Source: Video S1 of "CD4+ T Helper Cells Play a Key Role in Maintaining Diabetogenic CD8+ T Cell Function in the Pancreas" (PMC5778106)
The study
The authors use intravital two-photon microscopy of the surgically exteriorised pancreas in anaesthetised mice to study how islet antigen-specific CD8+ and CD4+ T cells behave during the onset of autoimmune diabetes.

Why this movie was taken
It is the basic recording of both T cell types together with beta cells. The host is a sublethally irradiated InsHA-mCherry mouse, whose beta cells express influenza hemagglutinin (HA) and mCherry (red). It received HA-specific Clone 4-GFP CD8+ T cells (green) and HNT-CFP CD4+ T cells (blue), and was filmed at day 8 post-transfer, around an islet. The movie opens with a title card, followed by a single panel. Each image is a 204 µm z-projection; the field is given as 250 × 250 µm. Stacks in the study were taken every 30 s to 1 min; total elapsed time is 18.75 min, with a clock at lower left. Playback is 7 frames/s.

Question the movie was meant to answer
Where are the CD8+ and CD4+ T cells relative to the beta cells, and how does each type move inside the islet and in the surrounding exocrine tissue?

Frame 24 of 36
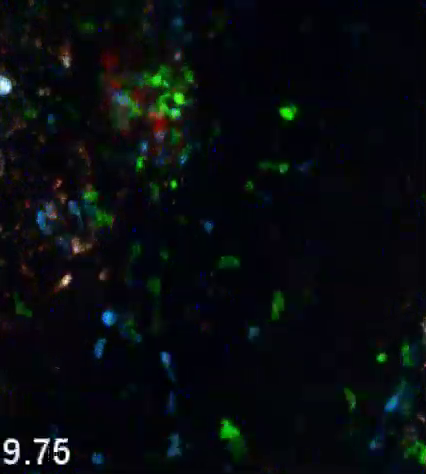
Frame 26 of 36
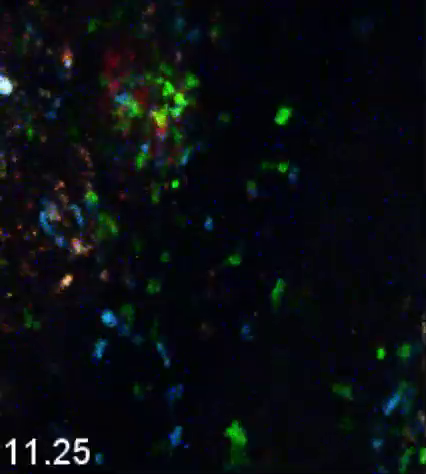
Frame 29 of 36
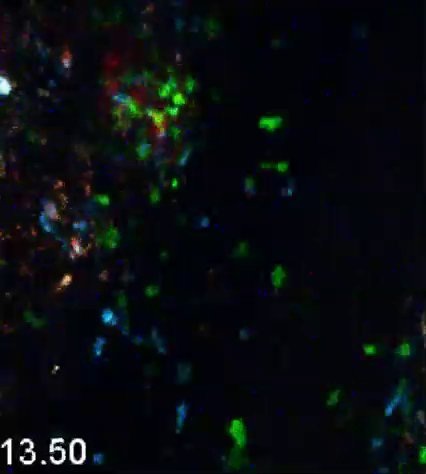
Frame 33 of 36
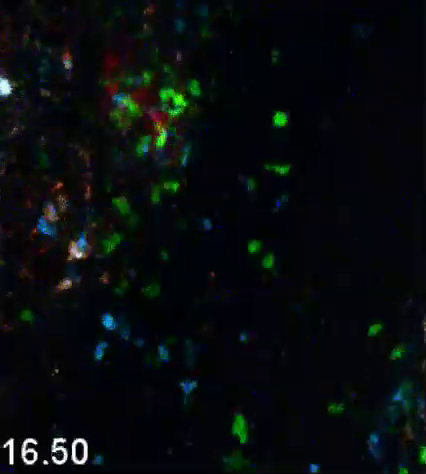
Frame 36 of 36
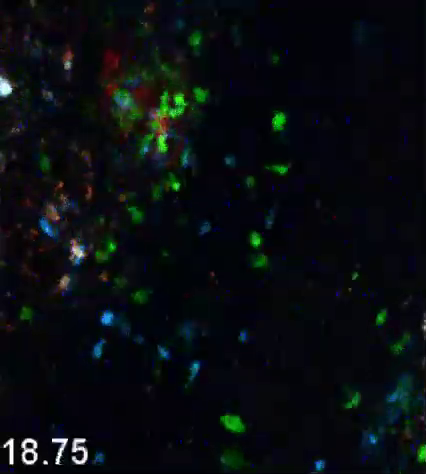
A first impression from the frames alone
CD8+ cells form, lose and re-form a ring around the same spot with little or no mCherry. Seen: CD8+ signal surrounds a small unlabelled centre at frames 22 to 24, breaks up from frame 25, closes again by frames 32 to 35 and opens at frame 36. The second ring lies at nearly the same place. Established: effector CD8+ cells can gather several at a time on one target or presenting cell. Inference: the return suggests a fixed attractant such as a beta cell with lost or weak mCherry, an antigen-presenting cell or a capillary seen end-on. If the centre is a beta cell under attack, ring cycling would be serial engagement of one target. Crowded cells in a deep projection could also make a ring by chance.

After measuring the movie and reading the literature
Killer T cells briefly encircle one islet spot
At the edge of one mouse islet, a C-shaped pair of nearly stationary T cell signals (one perhaps overlapped by a helper cell) is closed twice into a ring about 10 micrometres across by other killer T cell signals passing its open side, so the ring's return to the same spot does not need a special target in the gap.

Three things cannot be tested here: the depth of the ring members, what lies in the gap, and with certainty which cell closes the ring. The data are one site, two episodes, in a 204 µm projection.

The first reader saw a CD8+ ring form, break up and form again round one spot, and inferred a fixed attractant. The ring is real in the pixels: it is the strongest ring-like feature in the islet at frames 22-26 and 34-36. A strictly closed hole exists only at frames 22, 24 and 35, and only frame 35 passes the stricter thresholds.

It does not break up. The east and south arc stays bright from frame 24 onwards while the west side opens at about frames 28-32. The east member is found in 26 of 26 frames within about 3 µm, and the south member in 16 of 16 frames from frame 21. One west cell links onto the red patch by frame 26; the upper west part of the second ring links back to a cell from the top of the islet. The lower west part cannot be traced, so the first cell may have returned.

With the two residents held fixed and other cells scattered, a strong ring (95 or more) appears at this site in 5% of placements, against 0 of 400 without them; adding the northern cell gives 12%. So the return to the same spot is largely set by cells that never left. Against this, the second ring's contrast is reached in only 3.5-7.5% of such placements, so contact with a shared structure is not excluded.

The gap is about 6 µm and the ring crest about 11 µm, small for a beta cell. Red there is low before, during and after; the authors saw no tag extinction. CD8+ signal covers the spot at frames 19-21. CFP overlaps the south arm at first, so a CD4+ cell may contribute.

Several CD8+ cells round one target is already reported in Video S2, where the centre is visibly red. Figure 1D pictures the final arch without comment. Confined islet CD8+ motility is known, as is multi-CTL contact with one tumour cell. Re-closing round a dark gap was found in 0 of the 4 other movies opened.

Verdict: a modest, single case, best read as a persistent C closed twice by passing cells. Serial engagement of one target is not excluded but not supported. Single optical sections with a vessel or myeloid label would decide.

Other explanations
1. Several CD8+ cells serially engaging one dim or unlabelled beta cell, about 12%. For: authors report several CD8+ cells on one beta cell in S2; ring rarer than chance. Against: hole about 6 µm, smaller than a beta cell (about 10 µm or more, established knowledge), though GFP blur could narrow it; red low before, during and after; CD8+ signal covers the spot at frames 19-21; authors saw no tag extinction. 
2. Cells round an unlabelled antigen-presenting cell or end-on capillary, about 15%. For: hole fits a capillary; Figure 2C-F shows CD8+ and three-cell contacts with F4/80+ or CD11c+ cells in exocrine tissue; CFP overlaps one arm; ring scores exceed most placements. Against: nothing in this movie marks either. Not testable. 
3. Wholly chance projection of cells at different depths, about 10%. For: 204 µm projection, NA 0.4; high scores also in crowded S3. Against: free-placement nulls rarely reach the strongest frames. This overlaps with the best explanation, which also allows members to differ in depth. 
4. Codec artefact for the ring as a whole, about 3%. Frame 25 has a global jump (difference 6.27 against about 3), so the opening time near frame 24/25 is soft; the second closure is not at such a jump.

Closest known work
Nearest opened: PMC5778106 (source): several CD8+ cells on one beta cell and islet arrest; its example has a visible mCherry+ centre. What is left as new is only the opening and re-closing of one side of a ring round a dark gap, n = 1 site. 
PMC5990596 (opened in passages; similar Clone 4/HNT model): confined, CXCR3-dependent islet CD8+ motility; explains the persistent arc; no ring in the passages read. 
PMC3009738 (opened in passages): intravital islet imaging; a minority of T cells hold beta cell contact, some over an hour; apoptosis rarely seen; authors warn contact may not mean killing. 
PMC8410835 (opened in passages): sequential or simultaneous multi-CTL contacts precede tumour cell death; same idea as serial engagement but with damage reporters, in tumours. 
PMC7669268 (opened in passages): CTL swarming through CCL3/CCL4; tumour scale. 
PMC4983548 (opened in passages): review of intravital islet imaging. 
PMC3248300: attempted, not available, unread. 
PMC3510245: abstract opening only.

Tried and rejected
MCherry loss at the centre: rejected, red equally low before the ring. Whole-ring break-up and reassembly: rejected, only the west side opens. Drift making the ring return: rejected, reference strip 2 px or less; the 17.8 px whole-frame shift at frame 36 was not reproduced and looks like a registration failure. Chance alone: three placement nulls run, post hoc and crude. Codec refresh: affects timing at frame 25 only. General arrest as shown by tracking in this movie: not established; of 7 peaks at frame 23 only 3 could be followed to frame 36 and 1 of those stayed within 5 px, so arrest of islet cells in general rests on the paper's data. 'A different west cell each time': not established.

